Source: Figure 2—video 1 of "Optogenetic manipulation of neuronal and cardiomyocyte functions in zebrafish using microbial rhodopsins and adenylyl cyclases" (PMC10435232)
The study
The authors express light-sensitive microbial proteins in chosen cells of zebrafish larvae, shine light on those cells and record what the animals do, comparing several tools.

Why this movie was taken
It is the example for CrChR2[T159C]-mCherry, an established light-gated cation channel used here as a comparison tool. It is expressed through Gal4-UAS (vsx2:GAL4FF) in hindbrain reticulospinal V2a neurons, a cell type linked to locomotion in earlier work. One 3-day-old larva, lacking melanophores, is embedded in agarose with the agarose around the tail cut away, after recovery from anaesthesia. The hindbrain is lit with 470 nm light for 100 ms (0.4 mW/mm2 in the methods, area 0.30 x 0.34 mm). A blue circle added to the movie marks the light. The greyscale image is from an infrared camera (67 frames per second); mCherry is not imaged. Single panel; the printed clock runs from -2.016 to 4.733 s, with zero presumably the light onset. No scale bar is visible. The first frame looks blocky, probably from video compression.

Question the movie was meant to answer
Does the larva's behaviour change around the light pulse, and if so when, how and for how long?

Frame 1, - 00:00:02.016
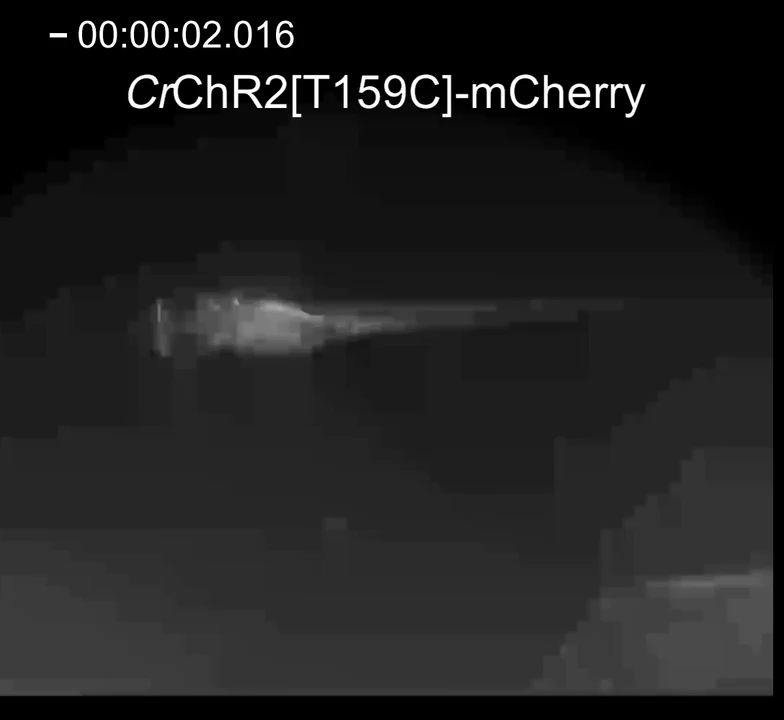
The tail of this 3-day-old larva serves as the readout of its hindbrain: agarose holds the head and the freed tail can swing. In other work, reticulospinal V2a neurons are glutamatergic cells that send axons from the hindbrain down the spinal cord, where they excite motor neurons and the interneurons of the locomotor circuit. Cross-inhibition between the two sides of the cord then makes left and right trunk muscle contract in turn, and the bend travels tailward as swimming.

Here these neurons carry CrChR2[T159C], a channel that opens in 470 nm light and lets cations in, so a 100 ms pulse should depolarize them and probably make them fire. The experiment asks whether that descending command is enough to start tail movement, and how long movement outlasts the light.

About two seconds before the pulse, the larva appears to be at rest: its tail extends straight behind the trunk with no bend to either side, and no light marker is shown. A straight posture fits a motor circuit without strong one-sided drive, but one frame cannot establish stillness, and compression blurs the thin tail tip. The neurons' own activity is not imaged, so it can only be inferred from the tail.

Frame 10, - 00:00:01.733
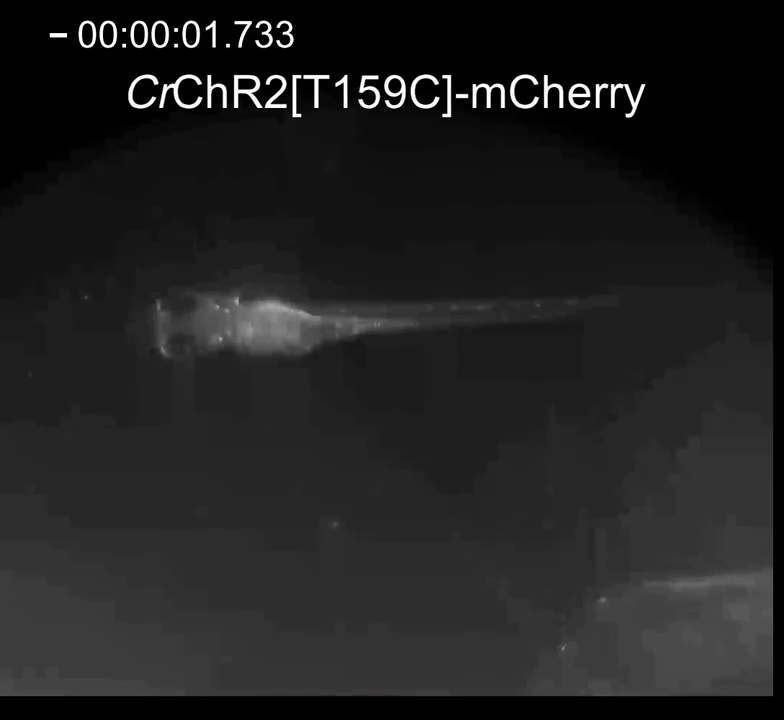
The larva stays at rest: over this 0.28 s the tail keeps the same straight line behind the trunk, with no bend to either side, and no light marker has appeared. The earlier impression of rest from a single frame is therefore stronger now. In other work, zebrafish larvae of about this age beat the tail tens of times per second when they swim, so a swim in progress should have shown the tail displaced in at least some frames here. The locomotor circuit is probably not driving the trunk muscles rhythmically, although weak or subthreshold activity in the V2a neurons would not be visible. The sharper outline of the tail and its tip comes from the video compression clearing, not from movement. A quarter of a second is still a short baseline, since larvae can also swim spontaneously between longer pauses.

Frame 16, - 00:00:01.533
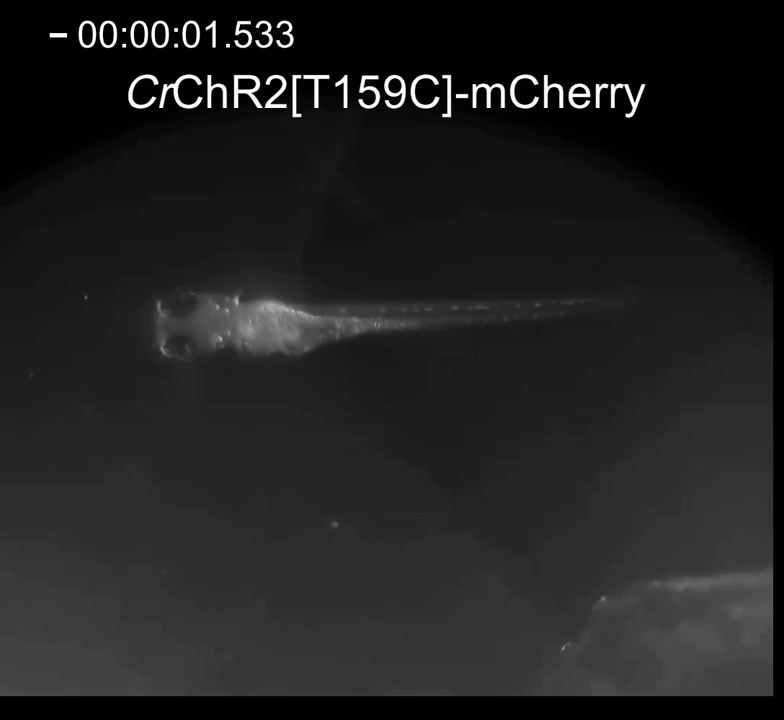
The larva is still at rest, which extends the quiet baseline to about half a second with no light marker yet. The trunk and tail keep the same straight line in every frame. Bright spots along the tail, probably reflective iridophores that remain in a larva without melanophores, become easier to see and show no sideways shift, so the trunk muscles on the two sides are not producing visible bends. The clearer eyes and tail tip reflect recovering video quality, not movement.

This quiet state is what would be expected if CrChR2[T159C] stays mostly closed before the pulse, because channelrhodopsin-2 responds mainly to blue light in other work and the infrared used for imaging should barely open it. Rest does not show that the V2a neurons are silent, only that any activity they have is not driving visible swimming.

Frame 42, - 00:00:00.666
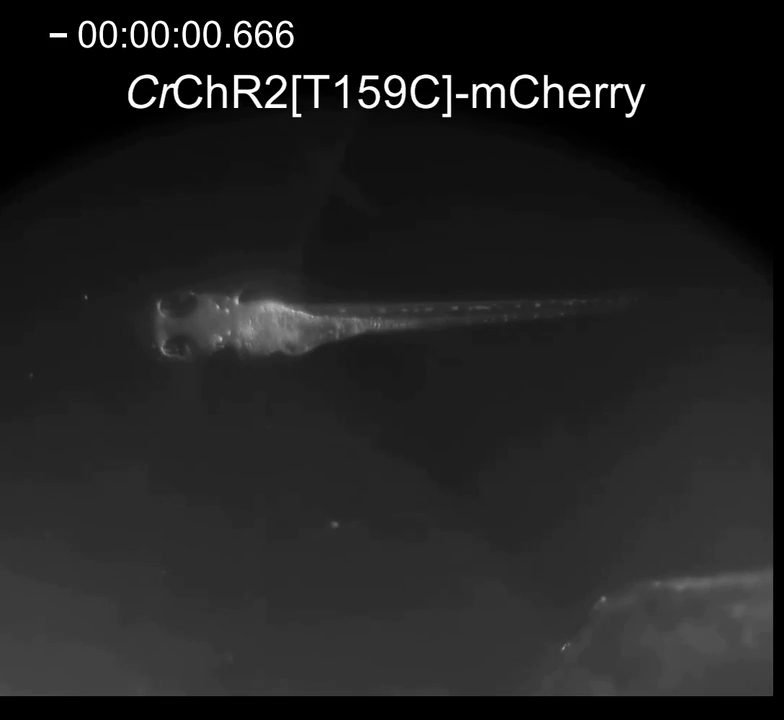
The larva stays at rest, so the quiet baseline now covers about 1.35 s, still with no light marker. The trunk and tail hold the same straight line, and the iridophore spots along the tail keep their places, with neither a beat nor a slow drift to one side. Trunk muscle tone is therefore probably low or balanced between left and right.

In other work, larvae of 2 to 3 days swim spontaneously in infrequent episodes that can last a few seconds, and the frequent bouts of a few hundred milliseconds replace these only at 4 to 5 days (PMC7029186). An episode of that length would be obvious here, and the long pause fits how rare they are. The longer the locomotor circuit stays quiet under infrared alone, the less likely it is that movement starting just after the pulse would be a coincidence, although one larva and one trial cannot rule that out.

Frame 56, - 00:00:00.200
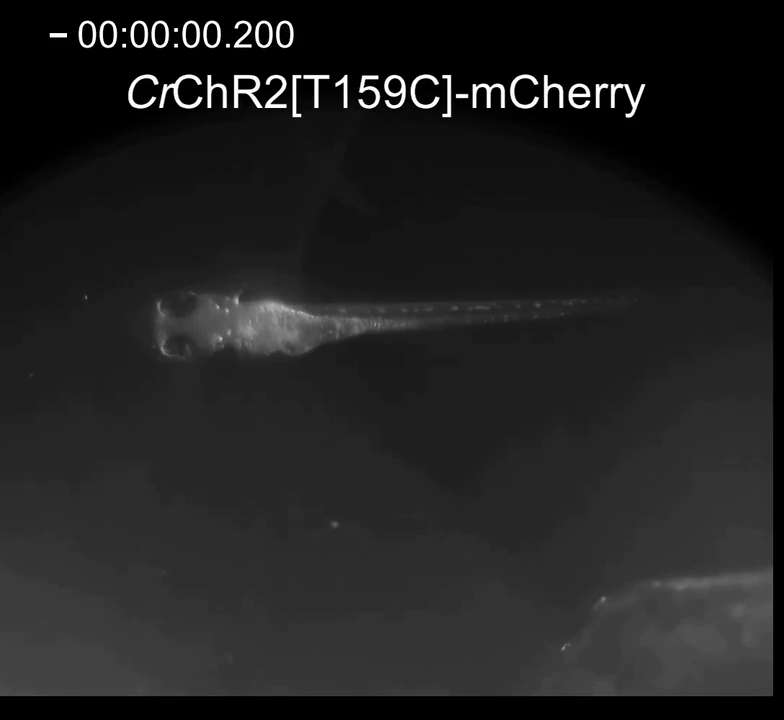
The larva remains at rest until 0.2 s before the expected light onset, with the trunk and tail in the same straight line and no light marker. The quiet baseline now covers about 1.8 s. Neither the freed tail nor the embedded head and trunk shows a shift, so there is no sign of a struggle or a swim bout building up before the pulse.

The locomotor circuit therefore probably enters the stimulus from a resting state, with any V2a activity too weak or too sparse to recruit trunk muscle visibly. This matters for the test: a larva already swimming could have its bout prolonged by the light, whereas here the pulse would have to start one. The straight tail also gives a clear reference for the first bend, although the movie's clock steps of about 33 ms will limit how precisely its delay can be read.

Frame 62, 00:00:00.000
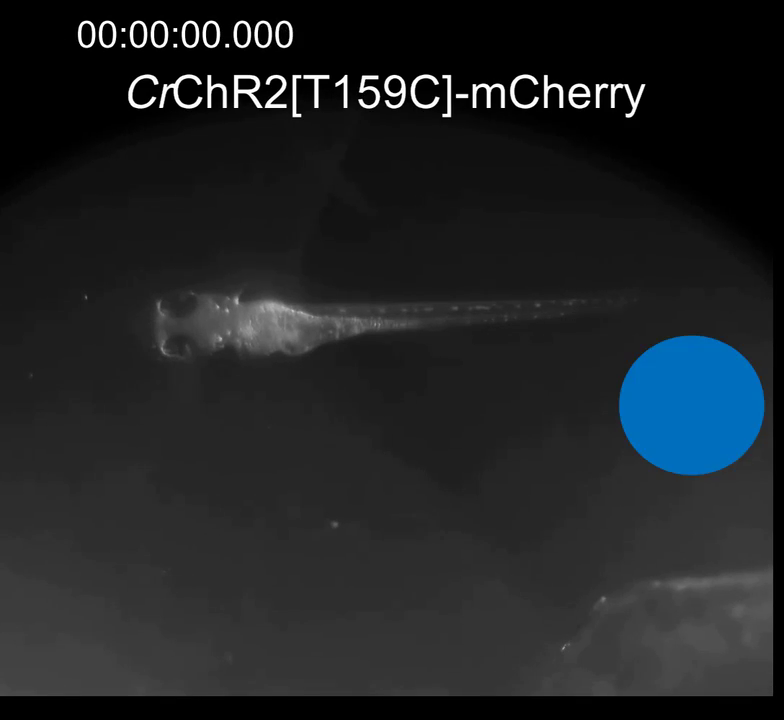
The 470 nm pulse has just begun and the larva has not yet responded. The light marker appears at clock zero, confirming that zero is light onset, while the tail holds the same straight line as throughout the two-second baseline. The marker lies in the empty space beside the tail, so it signals when the light is on, not where it falls; according to the methods the lit area is the hindbrain.

CrChR2[T159C] is probably opening now: in other work channelrhodopsin-2 opens within milliseconds, and the T159C change gives larger currents that shut off more slowly (PMC4047080). The V2a neurons must still reach spike threshold, send spikes down the cord and recruit motor neurons before muscle can bend the tail. A straight tail in the first lit frame therefore fits this chain of delays and does not yet mean that the light failed.

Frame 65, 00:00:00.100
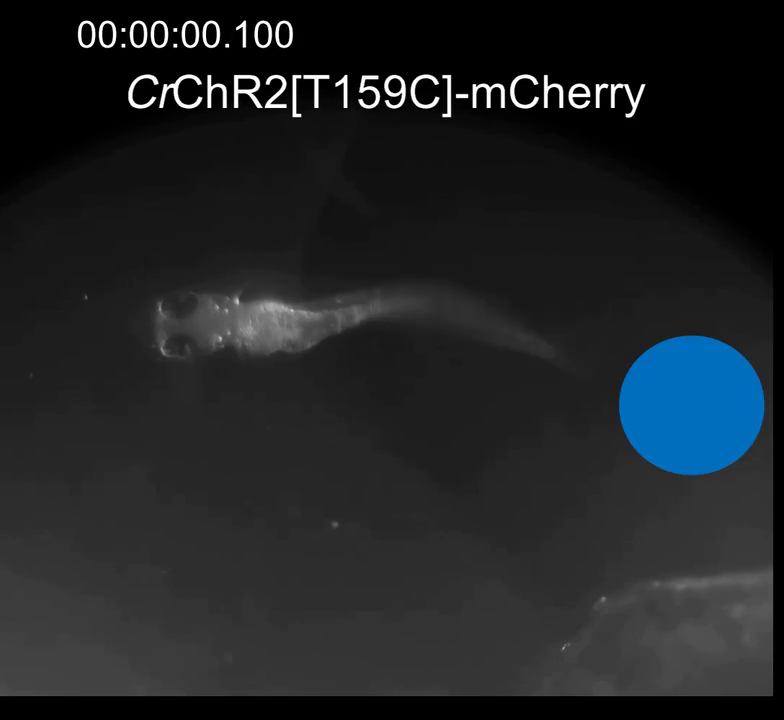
The larva starts to move during the light pulse: its tail is still straight at 33 ms but strongly bent at 66 ms, so visible movement begins between these times. The base of the tail is displaced to one side while its far half curls back toward the other. This S-shape probably means trunk muscle is active on opposite sides at different levels, as expected of a bend travelling tailward, rather than a simple one-sided twitch. By 100 ms the tail has partly uncurled, and its blur shows fast motion, while the embedded head stays put.

Opsin-driven V2a spikes recruiting the spinal swimming circuit probably explain this onset after about two quiet seconds. Visually evoked movements usually take longer in other work, making a response through the eyes less likely, but only larvae lacking the opsin could exclude it. The light marker is still on, so persistence beyond the pulse is untested, and 33 ms sampling cannot give the beat rate.

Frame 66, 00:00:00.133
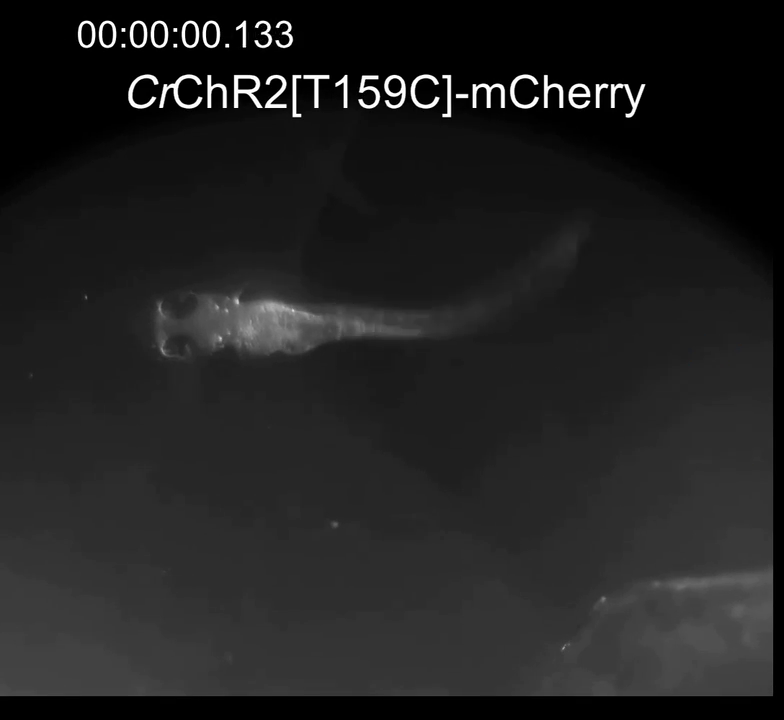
The larva is still moving just after the light ends, and its tail has now bent to the opposite side. The light marker is gone at 133 ms, 33 ms after the last lit frame. In that time the far half of the tail has swung across the body axis, reversing its curve, while the tail base has come back almost into line with the trunk and the head stays put. This reversal strengthens the reading of swimming rather than a one-sided twitch: trunk muscle on the other side is probably contracting, as expected from left-right alternation in the cord, although elastic recoil may contribute.

Movement this soon after the pulse does not yet show that the spinal circuit sustains itself. CrChR2[T159C] probably closes over tens of milliseconds, so the V2a neurons may still be depolarized, and spikes already sent still need time to act on muscle. How long the swimming lasts from here will help separate this lingering drive from a longer bout.

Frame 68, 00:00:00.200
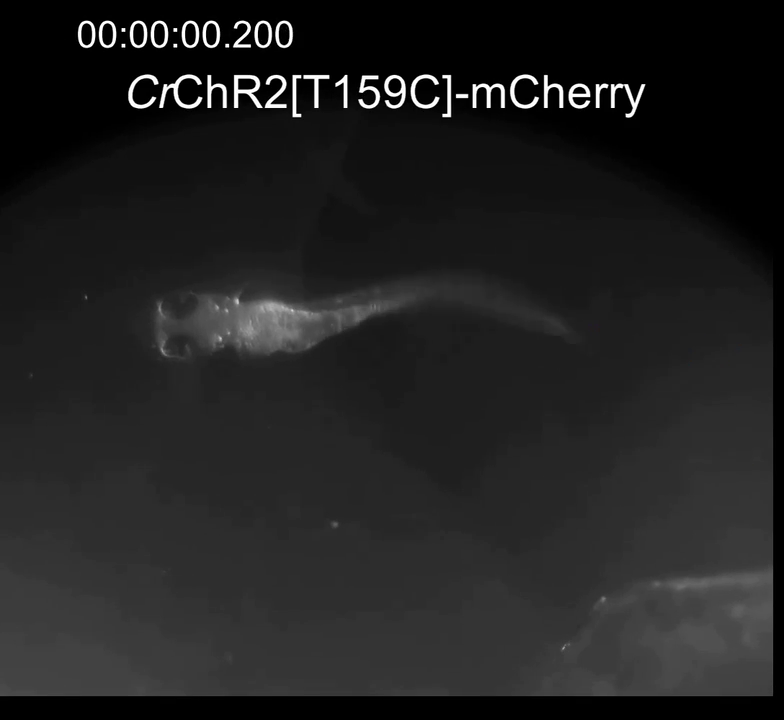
The larva keeps swimming after the light ends: the tail's far end, bent to one side at 133 ms, is curled sharply back across the body axis at 166 ms. This second reversal argues against elastic recoil alone, which should fade, and supports active left-right alternation by the spinal circuit. The embedded head stays put.

At 200 ms the tail base leans further to the side while the far half curves back more gently. The main bend lies closer to the trunk than at 166 ms, opposite to tailward travel, so it is probably a newer bend from a later wave, with stages missed between frames. The gentler curve may be just another phase of the beat, not the swim weakening.

Movement now outlasts the pulse by roughly 0.1 s. Slow closing of CrChR2[T159C] could still contribute, but continued firing in the hindbrain and spinal circuit becomes a stronger possibility.

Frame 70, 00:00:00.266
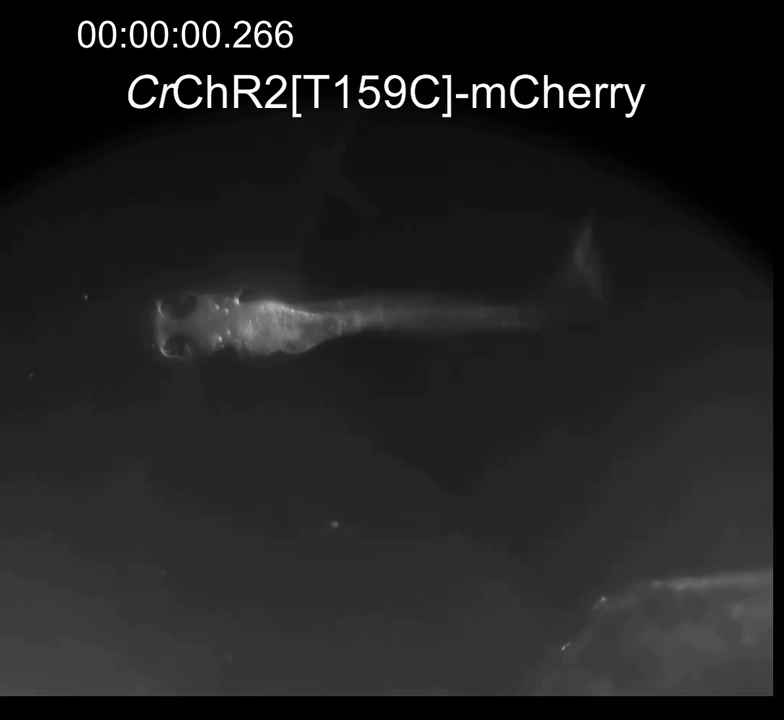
The larva is still swimming about 0.15 s after the light ended, and its spinal circuit has reversed the tail bend again. At 233 ms the tail keeps nearly the same arch as at 200 ms, only slightly deeper. By 266 ms the tail base is back in line with the trunk, and the tip is bent sharply across the axis to the opposite side. The bend is now near the tail's end, as expected once a wave has travelled tailward, although stages are missing between frames. The thin stretch before the tip is nearly lost to view, probably through fast movement.

The similar postures at 200 and 233 ms could mean a brief hold, or nearly one full beat between frames, since larvae often beat at around 30 Hz in other work.

CrChR2[T159C] has probably largely closed by now, given closing times of tens of milliseconds, so self-sustaining hindbrain and spinal activity, perhaps helped by sensory feedback, increasingly looks like the driver.

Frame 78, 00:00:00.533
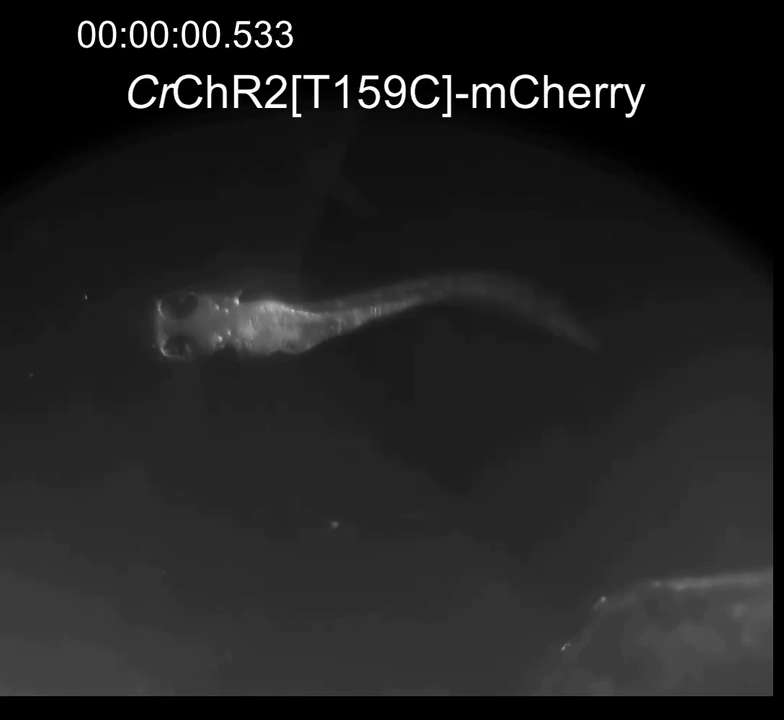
The larva is still swimming 0.43 s after the light ended, so its hindbrain and spinal circuits are probably sustaining a bout that the pulse only started. The tail tip keeps switching sides: it is bent one way at 0.300 s, the other at 0.333 to 0.366 s, back by 0.400 to 0.433 s, and across again at 0.466 s. Bends stay large, with no clear sign of fading, and the embedded head stays put.

In successive frames a bend often appears closer to the trunk, from the tip at 0.500 s to mid-tail at 0.533 s, for example. True waves probably run tailward and look reversed because just under one beat passes between frames. Similar postures recur every 0.13 to 0.17 s. For tailward waves that means roughly 23 Hz or, less likely, 53 Hz; taken at face value it would mean headward bends at about 7 Hz. Zebrafish larvae of 3 to 5 days beat mainly at 20 to 40 Hz (PMC7029186), which favours 23 Hz.

CrChR2[T159C] should have closed by now, which makes lingering channel current an unlikely driver. Recurrent excitation or sensory feedback from the moving tail could both contribute.

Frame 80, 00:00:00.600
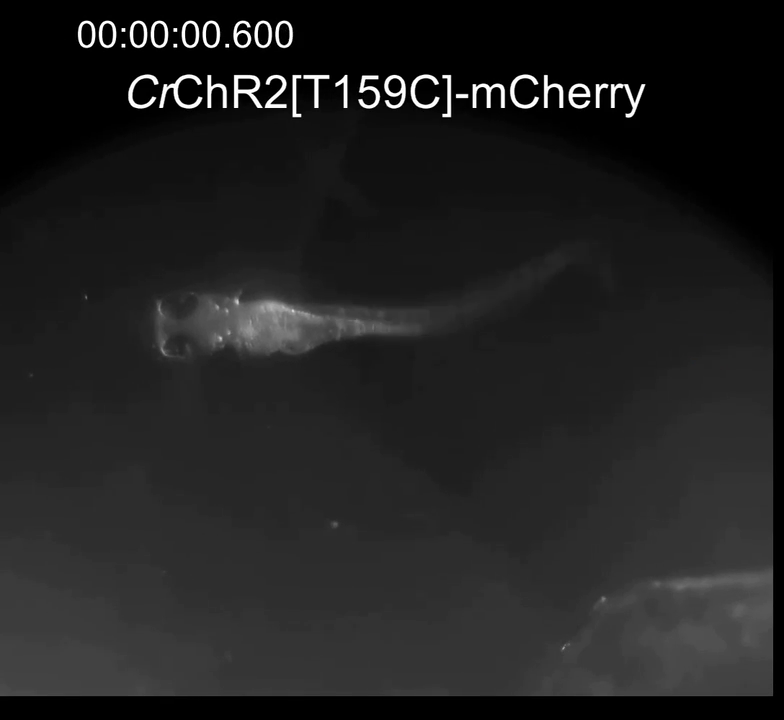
The larva keeps swimming 0.5 s after the light ended, with its spinal circuit still driving alternating bends along the tail. At 0.533 s the tail base leans to one side and the far half curves back. By 0.566 s the base is in line with the trunk and the tip has flicked sharply to the opposite side of its previous position. At 0.600 s the tail bends that same way from about its middle, while the faint tip already curls back.

Two opposite bends along one tail suggest that left and right muscle are active at different levels of the trunk, as in a travelling wave. The same-direction bend again appears nearer the trunk in the later frame, supporting the earlier reading that sampling makes tailward waves look reversed.

Bends remain large, so the bout shows no clear decline. Self-sustained hindbrain and spinal activity, possibly with sensory feedback, remains the likeliest driver, but tail movement alone cannot show whether the V2a neurons themselves are still firing.

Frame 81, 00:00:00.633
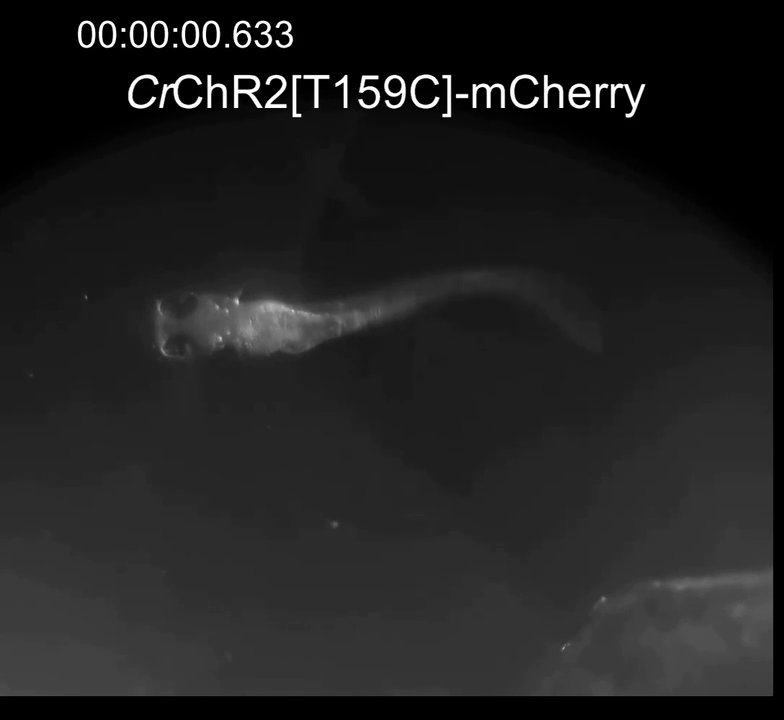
The larva is still swimming about 0.53 s after the light ended, so its hindbrain and spinal circuits are still recruiting trunk muscle in an alternating pattern. At 0.600 s the tail base is in line with the trunk, the bend begins about halfway along and only the tip curls back. By 0.633 s the tail base itself leans to that side, while the far half arches back and carries the tip just across the body axis. Both bends therefore lie closer to the trunk, and their size gives no sign that the bout is fading.

Sampling at just under one beat per frame remains the likelier reason for this apparent headward shift. The alternative is struggling: in other work, tadpoles and larval fish can make strong, slower bends that really do travel headward, and a rate of about 7 Hz would suit that. The original 67 frames per second could help distinguish these readings.

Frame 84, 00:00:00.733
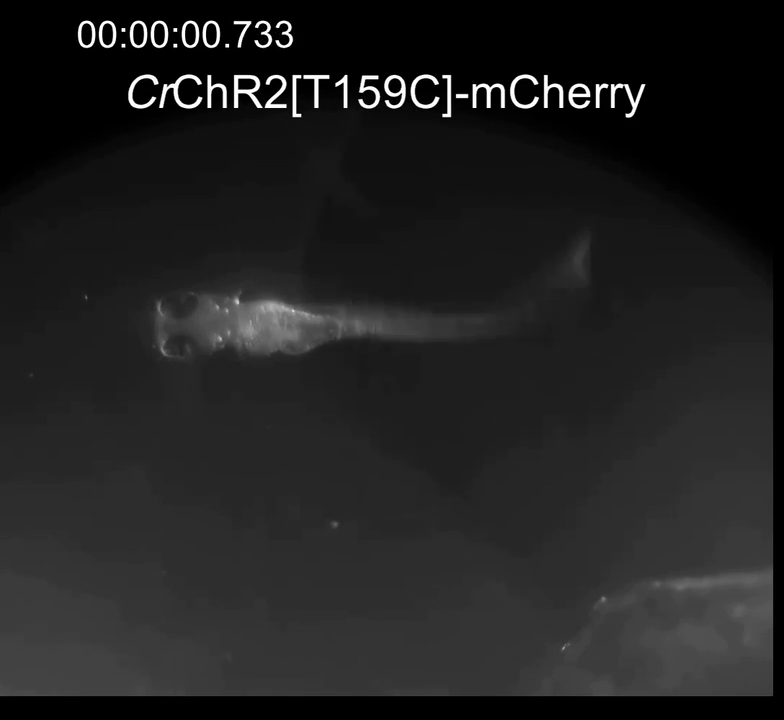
The larva is still swimming about 0.6 s after the light ended, its spinal circuit carrying the tail through another reversal. From 0.633 to 0.666 s the arch barely changes. At 0.700 s it is shallower and lies nearer the trunk, while a faint trace of the tip appears already curled back. By 0.733 s the tail base is in line with the trunk and the tip, which had crossed the axis, is bent strongly to the opposite side. The embedded head stays put, and the wide tip swing gives no clear sign of weakening.

The near-repeat follows those at 0.200 to 0.233, 0.333 to 0.366 and 0.466 to 0.500 s, so it comes back about once per recurrence of the whole sequence. A repeat this regular suggests a steady rhythm caught at particular phases, perhaps because the camera frames were thinned unevenly, rather than a beat that speeds up and slows down. Motor neurons are evidently still being recruited on alternating sides, probably by self-sustaining activity long after CrChR2[T159C] closed.

